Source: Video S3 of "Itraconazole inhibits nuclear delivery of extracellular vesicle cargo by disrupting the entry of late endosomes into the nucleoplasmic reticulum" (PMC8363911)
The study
The authors ask how cargo of extracellular vesicles, carried in late endosomes, reaches the nucleus of recipient cells, and test drugs on this route in cultured human cells. One site of interest is the nuclear envelope invagination (NEI), an infolding of the envelope into the nucleus.

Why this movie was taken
It belongs to a live-imaging comparison of solvent (DMSO), itraconazole (ICZ) and its metabolite hydroxy-ICZ. SW480 human colon cancer cells, here treated with 10 µM ICZ for 5 h, express ER-GFP (green: peripheral ER and nuclear envelope, including NEI) and Rab7-RFP (red: late endosomes). Single panel, one 0.2 µm optical section, one frame every 20 s for about 5 min; clock (min:s) at top left. The length of the scale bar is not stated for the video.

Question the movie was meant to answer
Where are the Rab7-RFP late endosomes relative to the nuclear envelope and its invagination, and how do they move over time under this treatment?

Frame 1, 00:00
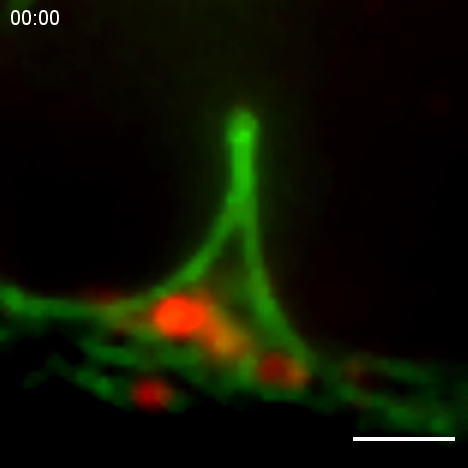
The nuclear envelope of this SW480 cell folds inward into a deep invagination. ER-GFP marks the envelope because its outer membrane is continuous with the ER, and the unlabelled nucleoplasm lies on both sides of the fold. Two curved walls enclose a funnel open to the cytoplasm, then converge into a narrow stalk with a slightly swollen, blind tip. The walls cannot be resolved separately in the stalk, so any cytoplasmic core there must be thin. ER-GFP meshwork fills much of the funnel as well as the shallow strip of cytoplasm outside it, so endosomes in the mouth sit among ER as well as beside envelope.

Rab7 marks late endosomes, which normally travel on microtubules and form contacts with the ER. Earlier work proposed that a tether of ER protein VAP-A, ORP3 and Rab7 brings them into such invaginations, placing vesicle cargo near nuclear pores. Itraconazole binds sterol-handling proteins such as NPC1 (PMC6952396) and is reported to act on the sterol pocket of ORP3 itself (PMC12224920), so it might disturb this docking; the movie tests whether endosomes still enter.

After 5 h of drug, the largest Rab7 body, perhaps several clustered endosomes, sits in the funnel's mouth against one wall. Others lie near the opposite wall's base and among the outer ER. None is evident in the stalk. Partial overlap with ER-GFP fits close apposition but cannot prove tethering, and one frame cannot separate blocked entry from endosomes that have yet to move.

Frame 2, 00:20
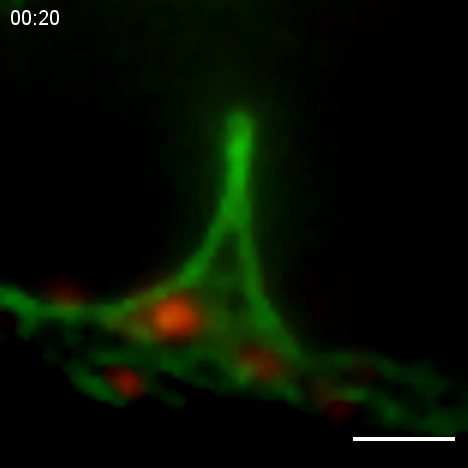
The late endosomes are still mobile after 5 h of itraconazole, both in the funnel's mouth and along the envelope outside it, with no distinct Rab7 body in the stalk. The large Rab7 body stays beside the same wall but becomes rounder, losing the extension that reached toward the opposite wall. This supports the idea that it was a cluster: one member probably left the thin optical section or moved away, though 20 s sampling cannot show which. Every Rab7 body in view dims over the same interval, so the dimming itself probably reflects bleaching or a small focus change rather than loss of endosomes.

The largest displacement is outside the mouth: a faint Rab7 spot on the nearby envelope at 00:00 is gone, and one lies about 0.4 scale bar farther from the invagination, probably the same endosome after a fast run. The endosome in the outer cytoplasm shifts along the strip, farther than the small sideways sway of the invagination, while nearby ER strands rearrange. Short microtubule-based runs or being carried with moving ER would both fit. Another Rab7 spot appears among the ER beyond the opposite wall's base, perhaps entering from another plane.

The persistent body could be held by contact with the envelope or simply be confined there; neither establishes a drug block.

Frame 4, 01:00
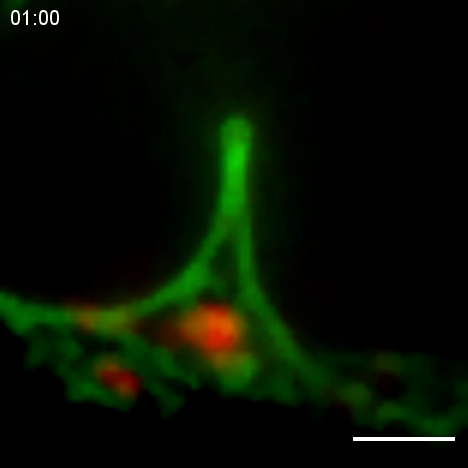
The late endosomes gather at the funnel's mouth but do not move deeper into the invagination. The large Rab7 body brightens again and regains a chain of smaller bodies reaching toward the opposite wall's base. By 01:00 the brightest signal is compact near the middle of the mouth, with a weaker patch overlapping ER-GFP below it and faint Rab7 trailing toward the original wall. The endosome near the opposite base probably joined this group, although 20 s sampling cannot separate true movement from members passing through the optical section.

This sideways shift exceeds the invagination's sway, so it weakens the idea that the body was firmly held against one wall. Brief contacts, microtubule pulling or confinement by the surrounding ER would all fit. At 01:00 Rab7 also overlies the nuclear envelope outside the mouth, where two adjacent spots overlap ER-GFP; late endosomes can therefore lie close to the envelope away from the invagination as well.

The outer endosome moves along the strip and back, suggesting short, reversing or ER-carried motion rather than directed transport. Late endosomes therefore still move and cluster under itraconazole, while the stalk remains without evident Rab7; one minute cannot establish a block.

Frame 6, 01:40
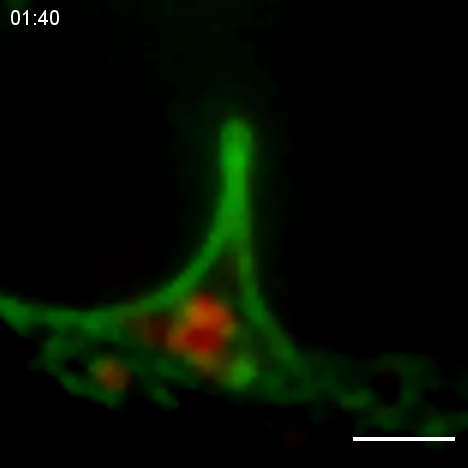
The late endosomes in the funnel's mouth rearrange as a group, still without entering the stalk. The compact Rab7 body stretches along the invagination's axis by 01:20, then resolves into two touching lobes by 01:40, supporting the idea that it contains several endosomes. The inner lobe reaches only slightly deeper, and the faint Rab7 haze near the funnel's apex is too weak to count as entry.

A patch overlapping the envelope outside the mouth persists at 01:20 but is gone at 01:40, when faint Rab7 lies between that wall and the cluster. It may have been drawn toward the group, perhaps by a microtubule motor, or have left the section.

A bright ER-GFP spot that overlapped the cluster's outer edge now sits largely beside it, so that apposition was probably brief. The outer endosome moves a little less than its own width along the strip by 01:20, then stays put and dims. Local mobility therefore persists under itraconazole, while the lack of inward progress could reflect lost docking or simply a stalk too narrow for these bodies.

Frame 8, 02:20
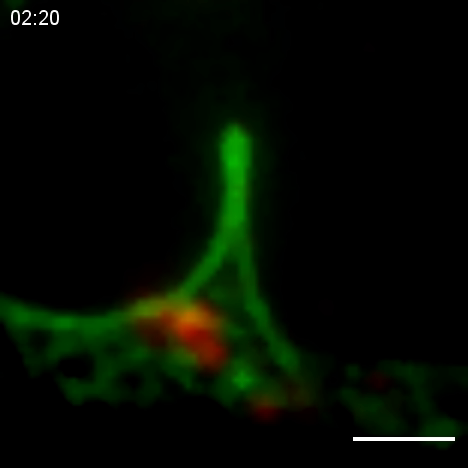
The late endosomes swing back to the wall where the largest body began, now with their broadest overlap with the envelope so far, but they go no deeper. At 02:00 the cluster is stretched across the mouth toward the outer cytoplasm. By 02:20 it lies obliquely, with its inner end over the wall and Rab7 spread outward along it. The wall keeps its smooth curve where they meet, so this contact exerts no visible pull or push on the envelope. The faint Rab7 on its nuclear side is probably blur or a sloping envelope, not entry.

This return suggests repeated, reversible contact rather than stable docking. The outer endosome is gone by 02:00, perhaps into the cluster's outer extension or out of the section, while another Rab7 spot appears by 02:20 near the opposite wall's base. The Rab7 haze at the funnel's apex is at its clearest at 02:00 and gone 20 s later. It is diffuse, with no defined body, so it may be blur from the cluster or an endosome just out of the section; either way nothing is seen to pass into the stalk. Envelope contact therefore still seems possible under itraconazole, while deeper entry remains unseen.

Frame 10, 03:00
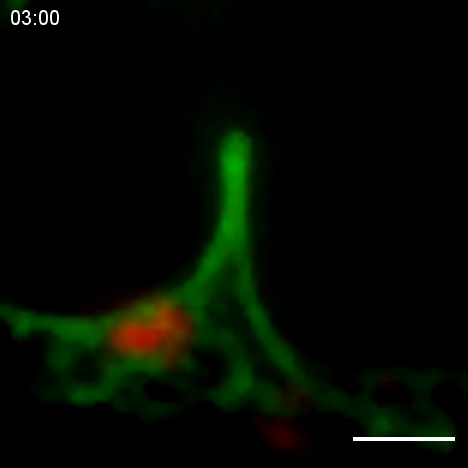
The late endosome cluster slides out of the funnel's mouth along the nuclear envelope, away from the stalk, while staying close to that envelope. At 02:40 its Rab7 signal is dimmer and more diffuse beneath the wall. By 03:00 a bright core lies under the funnel's outer shoulder, with a weaker lobe overlapping ER-GFP on its inner side. The dimming probably reflects endosomes shifting through the thin section rather than losing Rab7.

Sliding without clear separation could mean contacts that break and re-form along the envelope, or a motor pulling the cluster along a nearby microtubule. The surrounding ER also reorganises, opening wider gaps where the cluster had been, so ER movement may carry it too.

Near the opposite wall's base, a small Rab7 body moves toward the mouth by 02:40, but at 03:00 one lies farther out, either the same endosome reversing or a different one. With the stalk still lacking evident Rab7, envelope contact under itraconazole is not leading to deeper entry here, though without a control its cause remains open.

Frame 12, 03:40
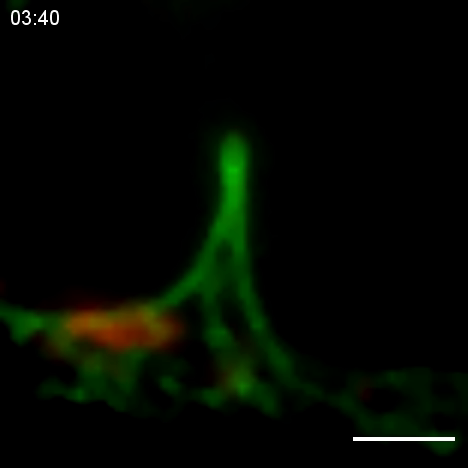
The late endosome cluster spreads along the nuclear envelope as it moves farther from the invagination. By 03:20 its compact core has become a chain, with one end still near the funnel's shoulder and the other overlapping the envelope farther out. By 03:40 it forms a flattened band along the envelope, clear of the mouth. Such stretching suggests linked or neighbouring endosomes moving by different amounts, perhaps with several envelope contacts or along a microtubule beside it. Late endosomes can therefore still lie close to the envelope under itraconazole, although overlap cannot show whether VAP-A–ORP3–Rab7 tethers hold them.

The vacated mouth is not empty: the ER network that has lain in the funnel throughout thins out and opens gaps, so one strand from near the apex to the outer ER, already present at 03:00, now stands out. It may be a tubule or another fold of envelope. At its outer end, a dim, elongated Rab7 body approaches by 03:20, but only weak Rab7 overlapping ER remains at 03:40, so it may have partly left the section. Neither group reaches the stalk.

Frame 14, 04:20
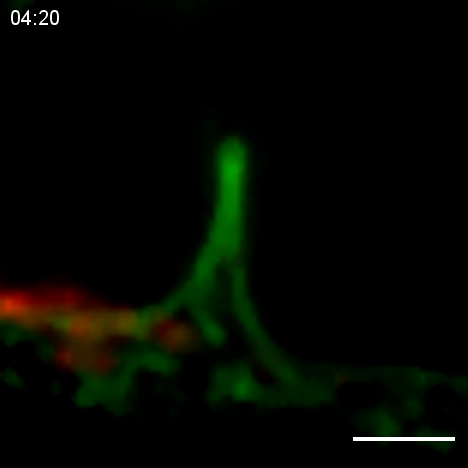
The late endosome cluster breaks up along the nuclear envelope, and most of its Rab7 signal is now away from the invagination. At 04:00 the band divides into a lobe near the funnel's shoulder and one farther out. By 04:20 Rab7 runs along the envelope to the edge of the field, leaving a small, dim body beside the shoulder and weaker ones among the ER. This strengthens the view that the cluster held several endosomes able to move separately, perhaps through different motors or ER contacts. The brightest signal may include newcomers, since Rab7 was already entering from that edge at 04:00.

Rab7 on the nuclear side probably lies over or under a sloping envelope, or moved between channel exposures; it does not establish nuclear entry.

The strand in the mouth loses its visible link to the outer ER, where the weak Rab7 has also gone; remodelling or a shift in plane would fit. The stalk still lacks evident Rab7, so under itraconazole proximity to the envelope persists without deeper entry.

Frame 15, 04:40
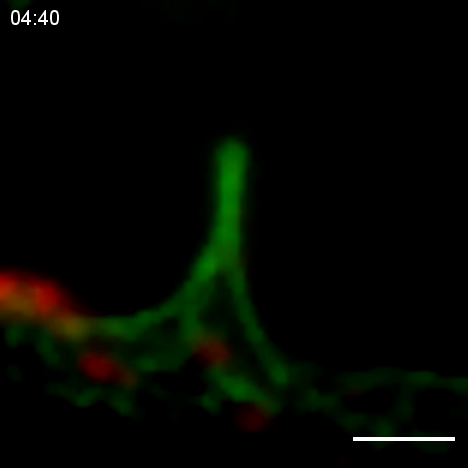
The late endosomes separate into two populations: most Rab7 signal gathers along the envelope at the edge of the field, while one body returns to the funnel's mouth. The envelope between them, overlain by Rab7 at 04:20, is now almost clear, so that association was short-lived. Beneath it, the weaker bodies among the ER give way to one compact, tailed endosome, probably by coming together or by one moving into focus.

The body in the mouth is probably the one from the funnel's shoulder, though a newcomer is possible. It sits between the inner ER strand and the outer ER, where brief ER contact or confinement could hold it. Another Rab7 body appears beyond the outer ER, perhaps from another plane.

Late endosomes can thus re-approach the invagination under itraconazole, which argues against simple immobility or exclusion from the mouth. Faint Rab7 haze at the apex is too weak to count as entry, and the stalk still lacks a distinct body. The bulge on the nuclear side still fits a sloping envelope.

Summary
This SW480 nucleus keeps a deep envelope invagination throughout: a funnel open to cytoplasm and threaded with ER, tapering to a narrow blind stalk. Late endosomes, probably driven by microtubule motors and by contacts with moving ER, explore its entrance. From 00:00 to 01:40 the main Rab7 cluster shifts from one wall to mid-mouth and resolves into lobes, while smaller bodies move through the surrounding ER and along the envelope outside. By 02:20 it returns to the first wall, overlapping it broadly. It then slides outward beneath the funnel's shoulder (03:00), flattens along the envelope (03:40) and breaks up (04:00–04:20). The mouth's share of the Rab7 signal falls from about nine-tenths at 02:00 to almost none at 04:00. At 04:40 most lies along the envelope far from the invagination, possibly with newcomers, while one body occupies the mouth again and others lie among the ER. Late endosomes thus remain mobile after 5 h of itraconazole, approaching the envelope repeatedly and reversibly, but no distinct Rab7 body is seen in the stalk.

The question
Partly answered. In this section, late endosomes lie in the funnel's mouth, along the neighbouring envelope and among peripheral ER, never as a distinct body in the stalk. They move sideways, cluster, separate and leave or re-approach the mouth (00:00, 01:00, 02:20, 03:40, 04:40). Haze at the apex, clearest at 02:00, is too weak and brief to count as entry. In another cell from the same study, with the same markers but in a file that does not name its treatment, Rab7 bodies do sit inside a thin invagination whose walls are also unresolved (00:20–01:20, 03:00, 04:00), so entry can be seen when it happens and an unresolved stalk need not exclude them. The pattern here is consistent with itraconazole hindering deep entry while sparing mobility and envelope proximity, as reported elsewhere for its disruption of the VAP-A–ORP3–Rab7 complex (PMC10415338). It does not demonstrate it: this is one cell, one thin plane and five minutes, overlap cannot show tethering, and this particular stalk may still be too narrow. Both markers also fade during recording, probably by bleaching, so faint late bodies could be missed.

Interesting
1. The whole invagination moves toward the cytoplasm by about a third of the scale bar, while the neighbouring envelope moves about half as far and the outer edge of the ER hardly at all. The fold becomes roughly 8% shallower, but its stalk and funnel keep nearly the same shape, so it seems to be displaced or slowly withdrawn rather than zippered shut. Fairly sure of the movement, unsure of the cause; nuclear rotation or a change in focus could contribute. Test with fast volumetric imaging, lamin labelling and solvent controls.

2. ER-GFP meshwork occupies the funnel from the start and thins to a distinct strand by 03:00–03:40; a Rab7 body sits beside the remaining inner strand at 04:40. Cytoplasmic ER within the funnel could offer docking sites or obstruct entry. Fairly sure of the ER signal, unsure of its role; the strand could be a fold of envelope. Test with correlative electron tomography and a lamin marker.

3. A Rab7 spot on the envelope outside the mouth apparently jumps about 0.4 scale bar within the first 20 s, while the cluster takes about 40 s to slide a similar distance out of the mouth (02:20–03:00). Single endosomes may be hauled by motors while the cluster is slowed by several contacts. Low confidence, since the spot could be two different endosomes. Test with faster imaging and acute microtubule disruption or VAP-A depletion.

